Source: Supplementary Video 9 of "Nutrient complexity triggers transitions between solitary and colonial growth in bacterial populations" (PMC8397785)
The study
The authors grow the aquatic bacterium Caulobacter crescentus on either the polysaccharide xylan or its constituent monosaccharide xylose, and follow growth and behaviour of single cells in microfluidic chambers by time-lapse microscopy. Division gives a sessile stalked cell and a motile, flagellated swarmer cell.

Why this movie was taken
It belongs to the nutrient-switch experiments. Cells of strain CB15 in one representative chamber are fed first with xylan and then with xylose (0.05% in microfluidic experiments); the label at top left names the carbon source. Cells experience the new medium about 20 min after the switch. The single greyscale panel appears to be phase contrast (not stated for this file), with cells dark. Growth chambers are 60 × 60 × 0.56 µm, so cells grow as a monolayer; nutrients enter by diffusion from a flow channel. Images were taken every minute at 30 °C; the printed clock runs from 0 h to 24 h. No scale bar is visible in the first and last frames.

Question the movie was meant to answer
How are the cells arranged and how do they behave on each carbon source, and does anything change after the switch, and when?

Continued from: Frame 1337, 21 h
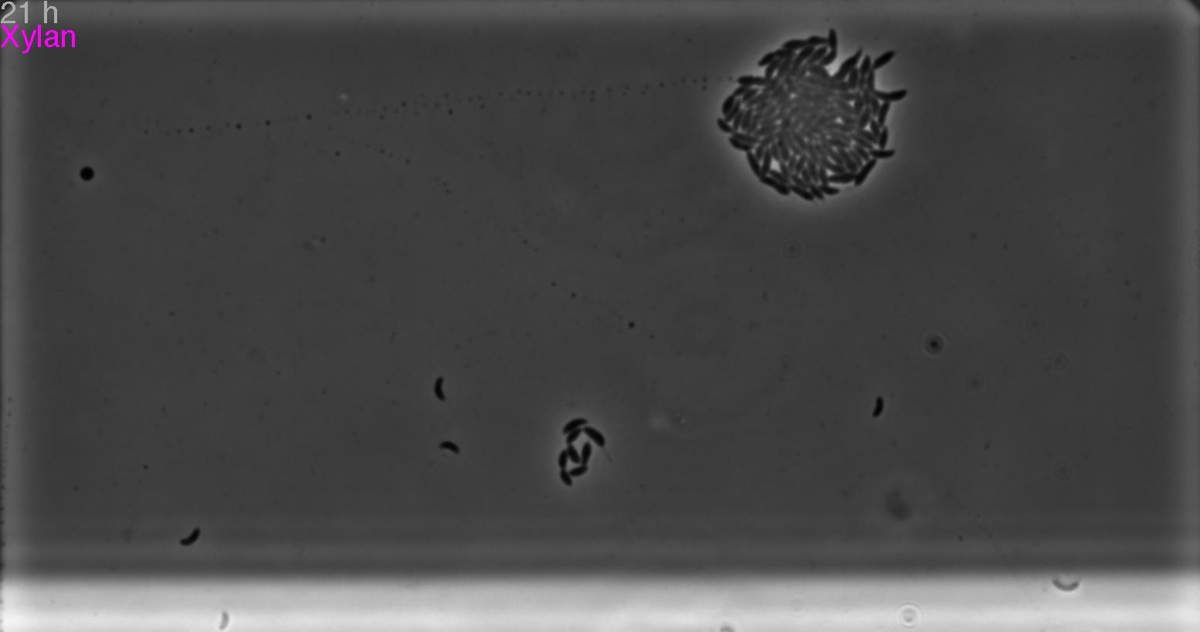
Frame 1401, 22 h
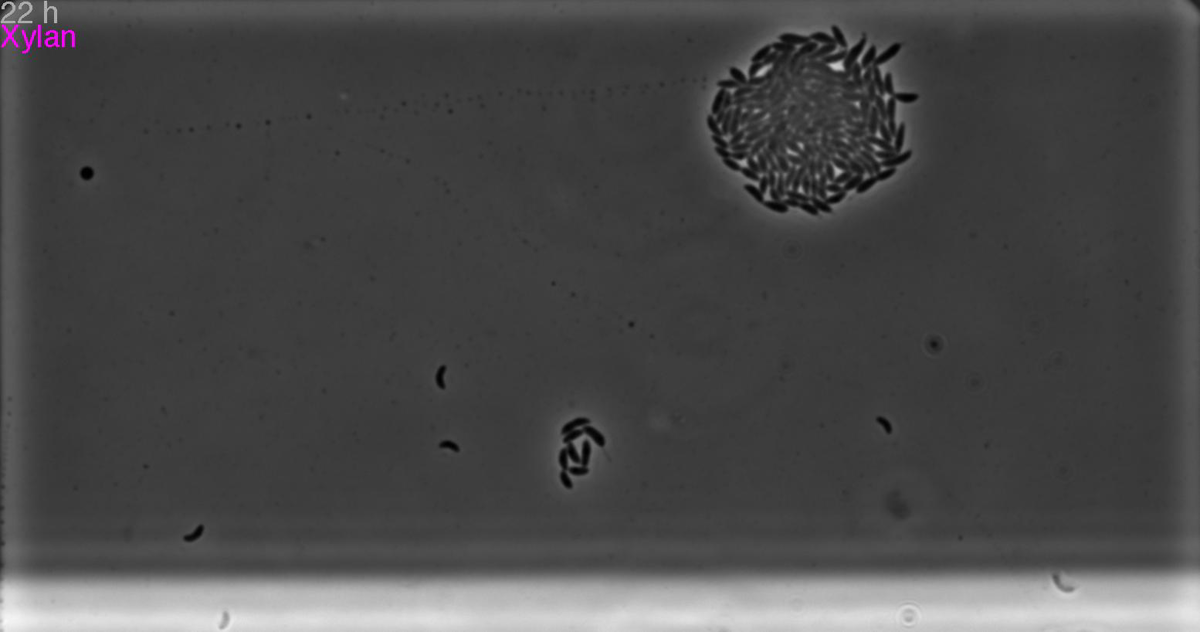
Caulobacter keeps growing on xylan and retaining its offspring. In about an hour the deep microcolony gains roughly a fifth to a quarter in area, to perhaps 100 cells, which still fits a doubling time near 3 h. Expansion is steady, and its rim moves outward mainly toward the open chamber. Crowded cells probably push one another into free space: the lower-left gap closes, the upper-right notch narrows to a small enclosed hole, and new small gaps open near the lower and upper-left edges. No cell visibly leaves.

The mid-chamber family lengthens slightly but stays at about eight cells, between divisions.

The isolated founders still do not grow, yet two reorient. The right-hand cell swings back and forth, then ends on the other side of its former lower pole, and the upper-left cell tilts and shifts by about half its length. Such jerky turning could be pivoting on a polar holdfast, driven by a flagellum, thermal motion or fluid disturbance, so it does not prove that they are active.

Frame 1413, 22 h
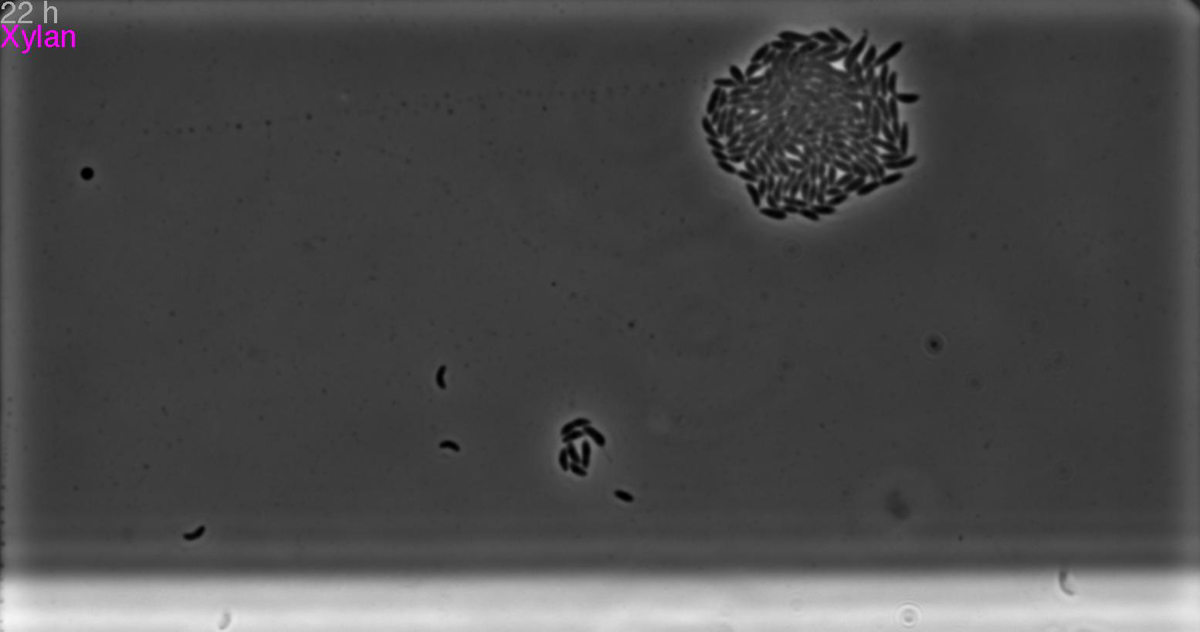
Caulobacter's mid-chamber family loses a member for the first time, while still on xylan. Its lowest cell comes free suddenly, turns roughly crosswise about a cell length away, then shifts farther toward the mouth. Seven cells stay together, including the one with the probable stalk. The detached cell may be a newborn swarmer that never anchored, but no flagellum is resolved.

The isolated right-hand cell also comes loose, shifting toward the mouth in the same short step, pausing, then disappearing. Its earlier swinging therefore probably reflected weak attachment. Because both cells move in the same general direction at about the same time, a fluid disturbance is as likely as swimming. The other three isolated founders keep their places.

The deep microcolony loses no visible cells and keeps expanding slightly, with its lower-left rim moving outward as small gaps open and close inside. With xylan still labelled, these departures cannot yet be credited to xylose.

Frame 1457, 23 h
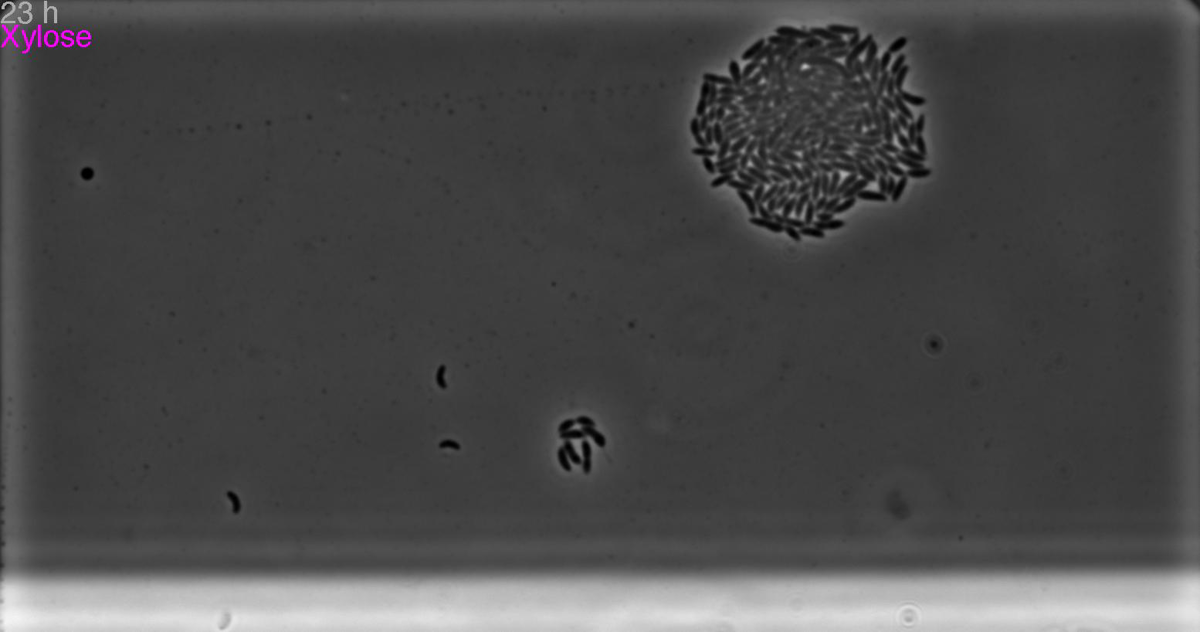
Caulobacter has just been switched to xylose, but the deep microcolony shows no mass dispersal and keeps growing. Its area rises by about a fifth to a quarter, close to the earlier pace, as growth pushes the rim outward, nearly fills the upper-right hole and splays cells on the lower right. If the label marks the switch itself, the roughly 20 min delay leaves only brief xylose exposure, probably too little for changed metabolism or a new generation of swarmers to show.

The mid-chamber family loses another small lowest cell near the label change, while its long upper cell resolves into two, keeping the family at about seven. The cell that detached earlier disappeared while xylan was still labelled, so shedding began before xylose.

Late in the interval, the isolated founder nearest the mouth turns and jumps about two cell lengths inward. This could be a first response to xylose, but a fluid disturbance or failed attachment fits equally well. The other two founders neither move nor grow.

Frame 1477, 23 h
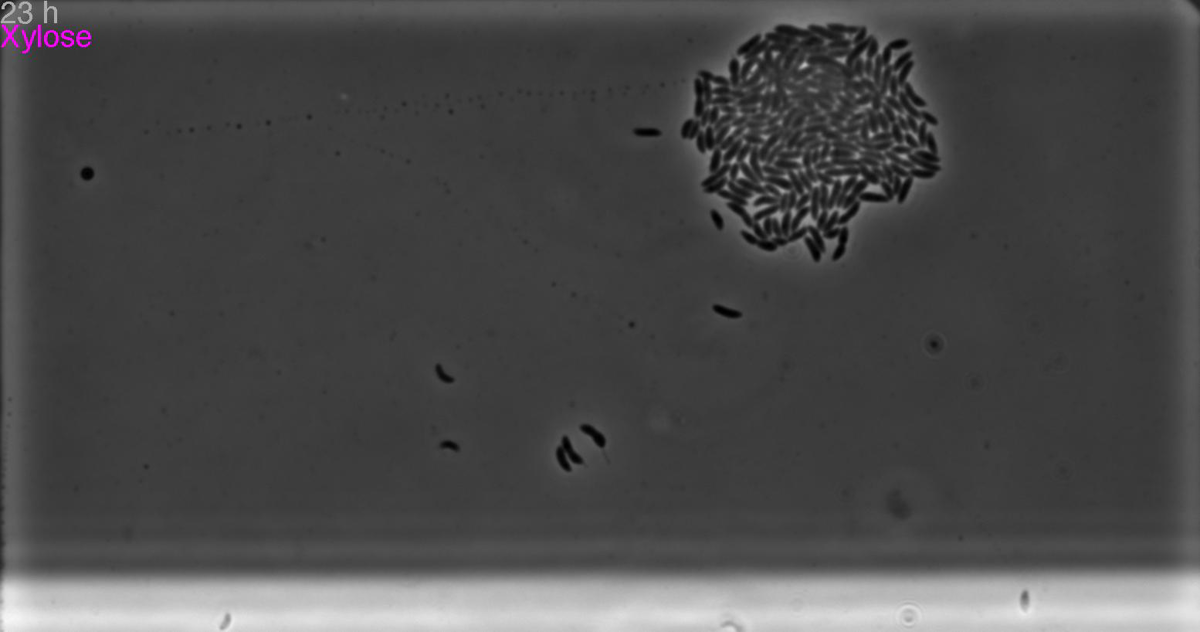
Caulobacter has begun to disperse, and the change is sudden. Both families hold together at first, then within about three minutes single cells come free of the deep microcolony's lower rim and appear in open space. By the end its lower side is loosened, with splayed cells and new gaps, though most of the group remains.

The mid-chamber family collapses from about seven cells to three. Two that stay bear an outward thread, probably a stalk, so holdfast-anchored cells may remain while unanchored siblings leave. Those leaving are probably swarmers, although flagella are unresolved. Loss is too fast to require new divisions; cells already present probably changed behaviour.

The first cells come loose about 50 min after the label changed, so roughly half an hour after xylose should have reached them. That leaves time for a behavioural response: with directly usable sugar, neighbours no longer offer shared xylan fragments. Loss of xylan rather than arrival of xylose could also be the trigger, because a companion chamber switched from xylan to no carbon source scatters too. The non-growing founder near the mouth vanishes and another tilts in the same step, so a fluid disturbance could contribute, although a companion chamber switched from xylan to xylan keeps its groups intact. Loose cells lying on different sides of the colony argue against simple one-way flow.

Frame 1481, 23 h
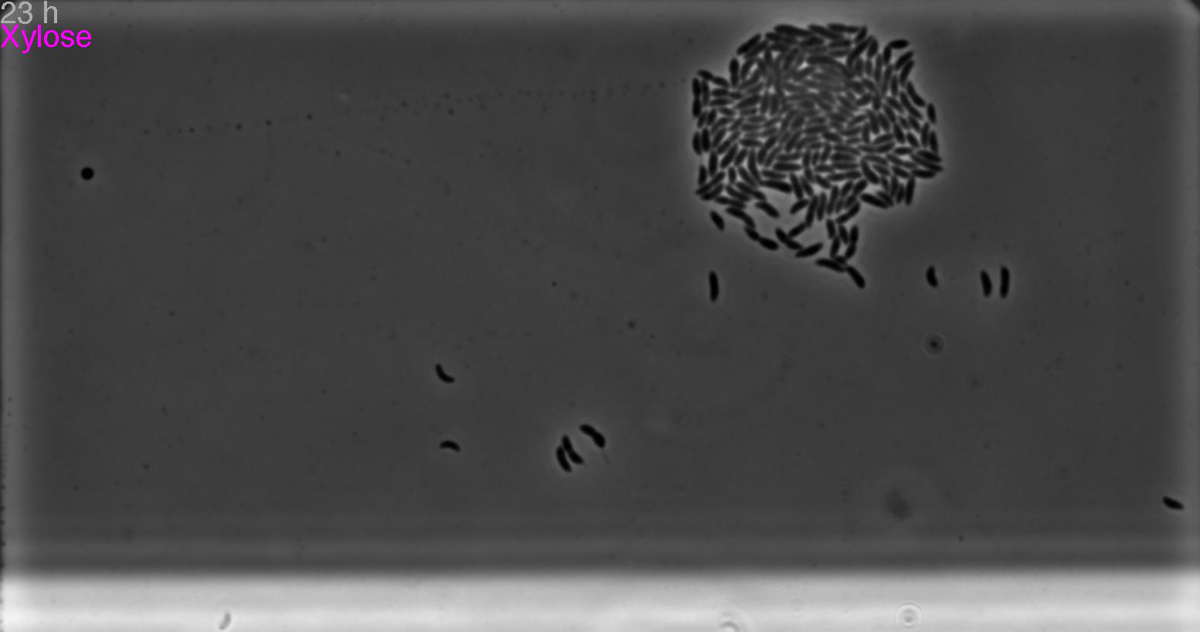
Caulobacter's dispersal continues on xylose, with cells leaving the deep microcolony individually. The two most distant loose cells seen earlier beside and below it are gone from those positions. Five now lie in open space, one of them far off near the mouth. They could be the same cells relocated or new leavers; they move too far between images to follow, which fits swimming swarmers.

Cells also disappear from just inside the lower rim, opening gaps behind a loose string of neighbours that remain. This looks more like selective departure than a flow peeling off the edge, although some gaps may come from cells shifting. The stayers are probably held by holdfasts or not yet motile. The sides and top remain packed, perhaps because dense neighbours block exit.

The mid-chamber trio, including the threaded cell, and the two non-growing founders keep their places. That weakens a chamber-wide fluid disturbance as the cause and favours a behavioural response to xylose, though poorly attached cells could still be moved selectively.

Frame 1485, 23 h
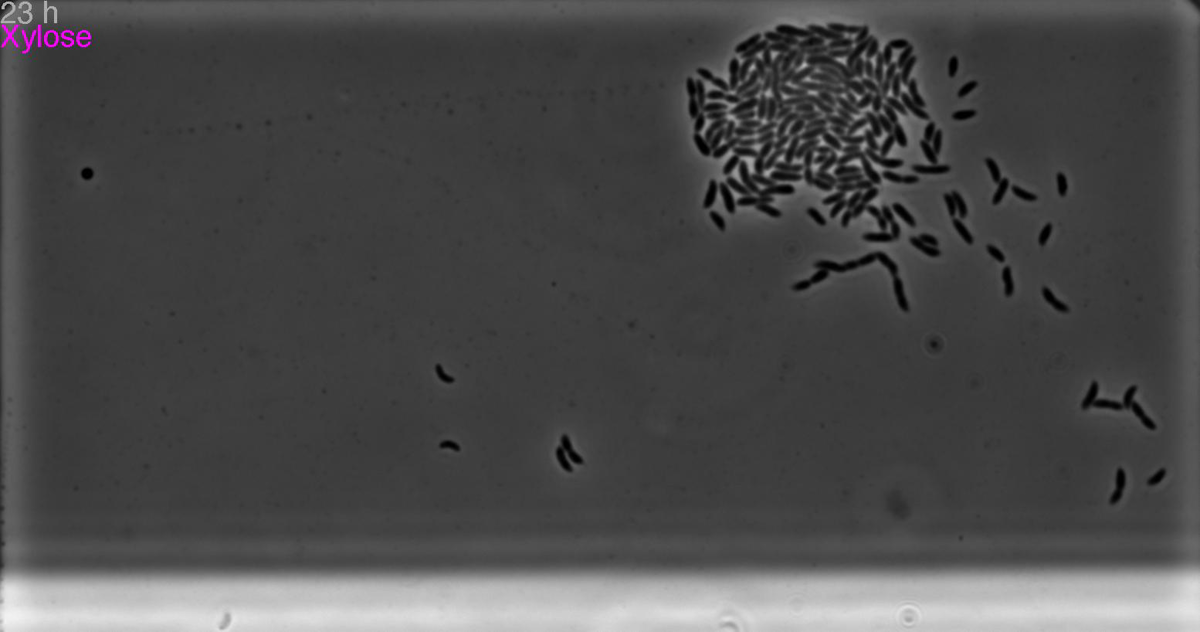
Caulobacter's dispersal on xylose accelerates from a trickle to a breakup of the colony's flank. The deep microcolony first loosens along its lower right, then sheds steadily more cells on that side, leaving about 30 scattered toward the mouth and side wall. This corrects my view that packing kept the sides closed, although the top and left remain largely compact.

The leavers are not only small newborn swarmers. Many are long and some pinched at the middle, and a string lies end to end below the colony while others touch in small groups. In Caulobacter, late predivisional cells already have an active flagellum at the pole opposite the stalk [PMC9568603], so some could swim; others may be drifting after their contacts loosened, still joined by incomplete division or sticky poles.

One mid-chamber cell with a thread leaves early, so that probable stalk did not guarantee lasting attachment. Its two siblings, one of them also threaded, and both non-growing founders stay put, arguing against strong chamber-wide flow, but the one-sided spread means local flow could help carry cells already released.

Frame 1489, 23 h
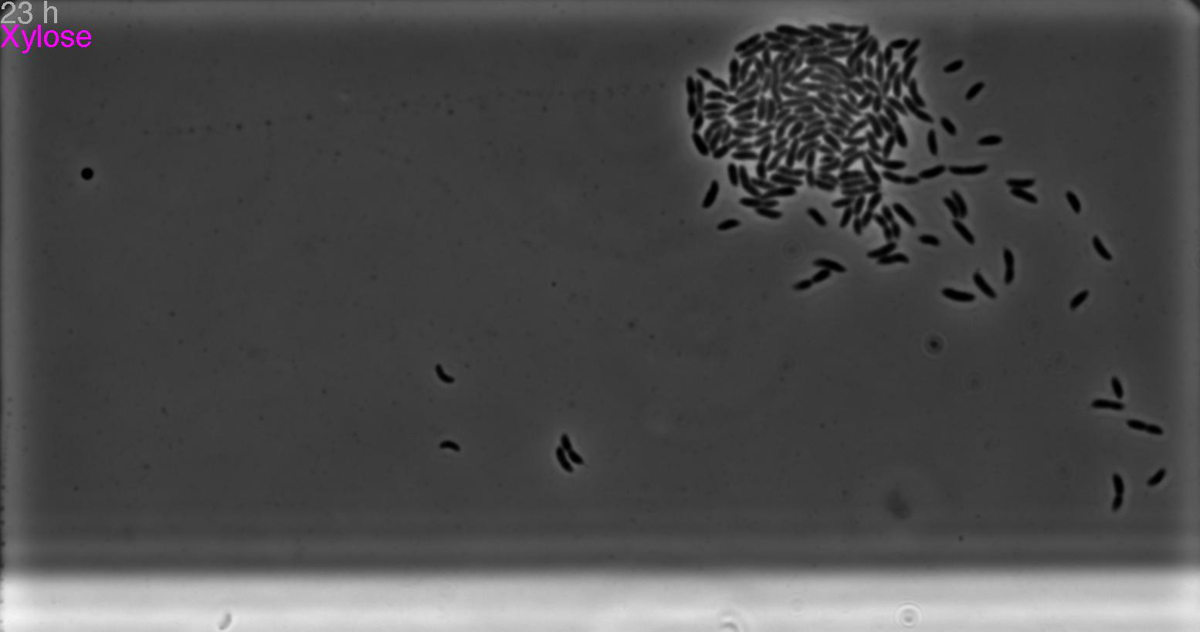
Caulobacter's released cells are now separating from one another on xylose, while the microcolony itself loses few further members. The end-to-end string below the colony breaks: its left three cells stay nearly in place and the rest leave, with two cells now lying farther toward the side wall. The four touching cells near the mouth also come apart, so any contact between those neighbours was weak, or incomplete divisions finished. At the right flank, other cells line up end to end, so pole-to-pole contact can form as well as break.

The scattered cells remain about 30, mostly on the same side. Several seem to have shifted only a cell length or two, and a loose trio beside the flank has hardly moved. Free Caulobacter swarmers swim tens of micrometres per second, so the slow cells are probably drifting, or stuck to the surface or to each other. Confinement alone is a poor explanation, because in a companion high-speed movie of a xylose-fed chamber cells turn visibly within fractions of a second. The slow cells weaken my suggestion that most leavers are freely swimming swarmers.

The remaining mid-chamber siblings and both non-growing founders stay put, again arguing against strong chamber-wide flow.

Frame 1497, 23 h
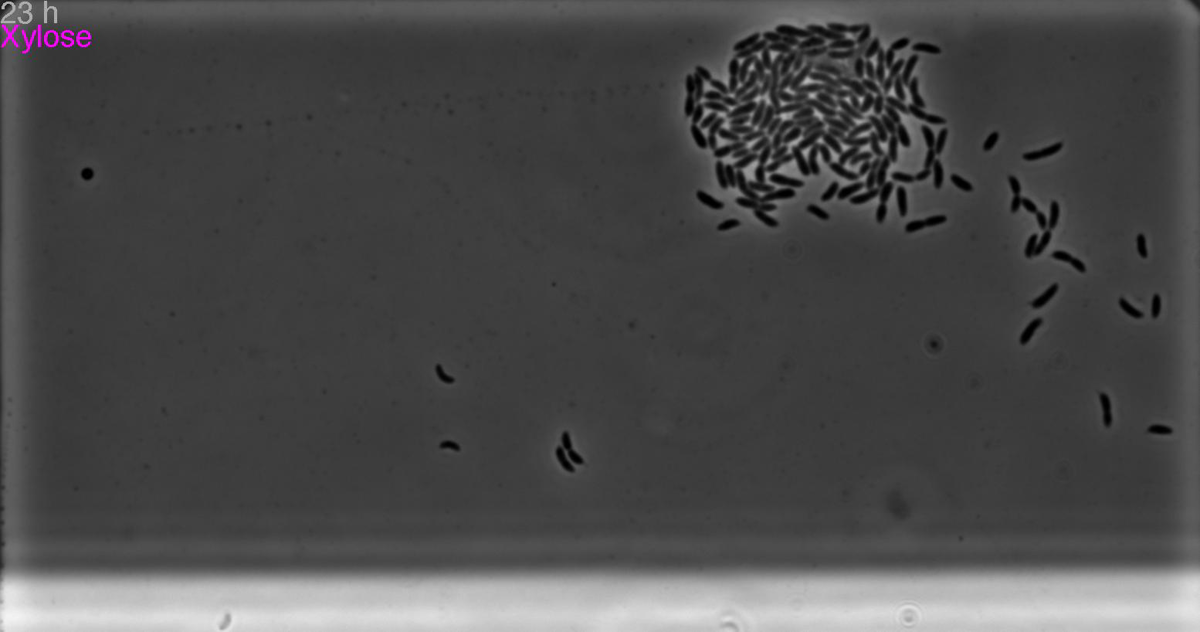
Caulobacter's microcolony is shedding cells again on xylose, so the lull was brief. The lower right projection breaks up, a gap opens behind the lower rim, and neighbours then shift to partly fill it, leaving a shorter, looser edge. The detached trio below is also gone from its place. One cell beside this edge is smeared in a single image, probably from moving during the exposure, so at least one leaver may be swimming.

Most released cells behave differently: they move together toward the side wall over several minutes, and a parallel pair seems to travel side by side. Such coordinated movement fits drift in a gentle current better than independent swimming. The motionless mid-chamber siblings and founders may simply be attached, so I gave them too much weight as evidence against flow.

Fewer loose cells remain near the mouth, so some have probably left the chamber. Xylose may therefore weaken retention while fluid carries cells away, as the left and top stay compact.

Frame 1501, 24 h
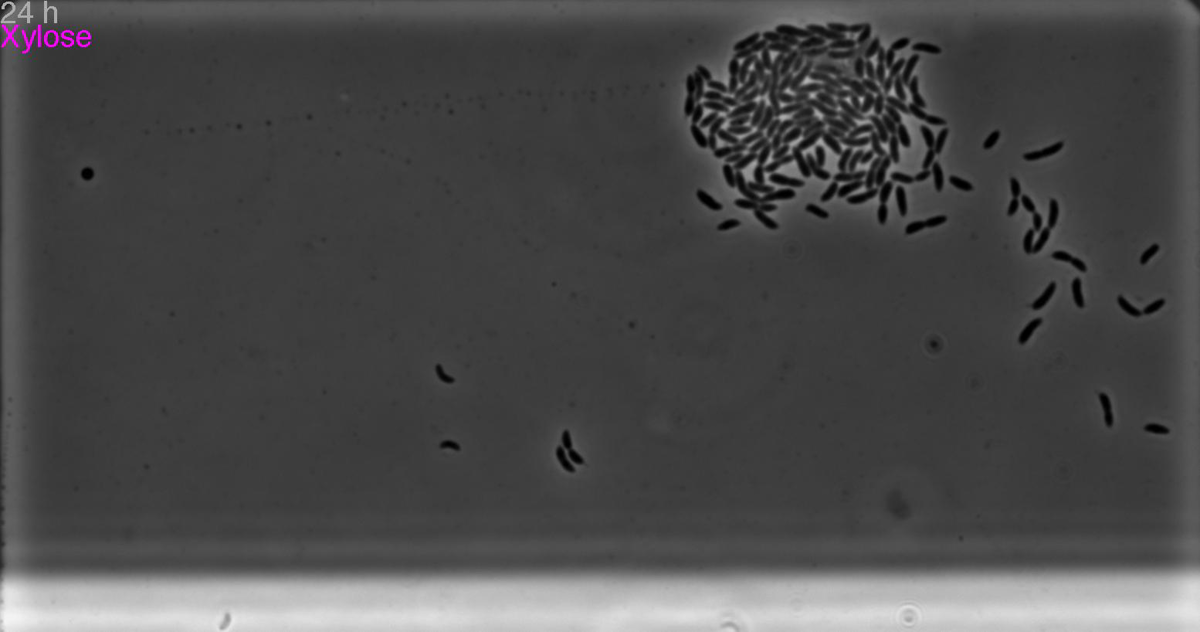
Caulobacter's dispersal on xylose has slowed again, leaving a loosened but still large microcolony. Most of its left, top and interior cells keep their places. Along the lower rim, cells turn and shift so that small gaps open inside the edge, and one cell at the lower left is no longer seen there. One additional cell appears among the released cells, possibly a leaver from the rim, although I cannot trace it.

Most released cells hardly move, including the end-to-end group beside the colony. The earlier joint drift has therefore stopped, so any current carrying them was probably intermittent. Two cells near the side wall swing about their lower poles, as if tethered there, although confinement could look similar.

The mid-chamber family now has three cells, because the threaded sibling, pinched in earlier images, has apparently divided. Both halves still lie together, so a cell can grow, divide and keep its daughter for the moment after the switch. The two non-growing founders remain unchanged. Xylose therefore seems to loosen the group in bursts, with many cells still retained; its timing favours a response to the switch, but cannot separate motility from lost adhesion.

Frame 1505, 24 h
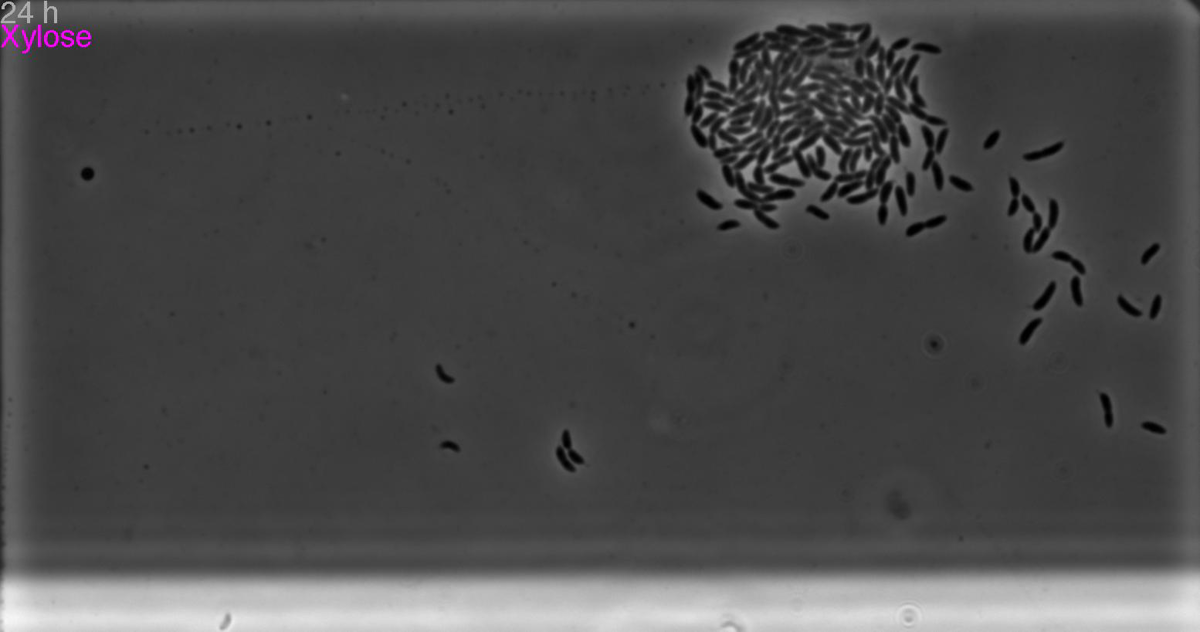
Caulobacter's dispersal on xylose is nearly at a standstill in this short final interval, with no visible departure from the chamber. A cell bridging the lower-right edge of the microcolony turns upright, opening the small gap it had closed off, while the left, top and interior stay packed. Contacts there are loose enough to break without the group falling apart.

Near the side wall, one released cell swings upright and parts from its neighbour, another tilts slightly, and the rest stay put. The swinging cell turns roughly about its middle, which weakens my earlier idea of tethering at the lower pole and fits a cell moving freely in confinement.

Two released cells bear a faint thread at one pole, probably a stalk, and one of these is pinched at mid-cell as if nearing division. The leavers therefore probably include stalked predivisional cells, so lost adhesion as well as swarmer motility may contribute to dispersal. The mid-chamber trio and both non-growing founders are unchanged.

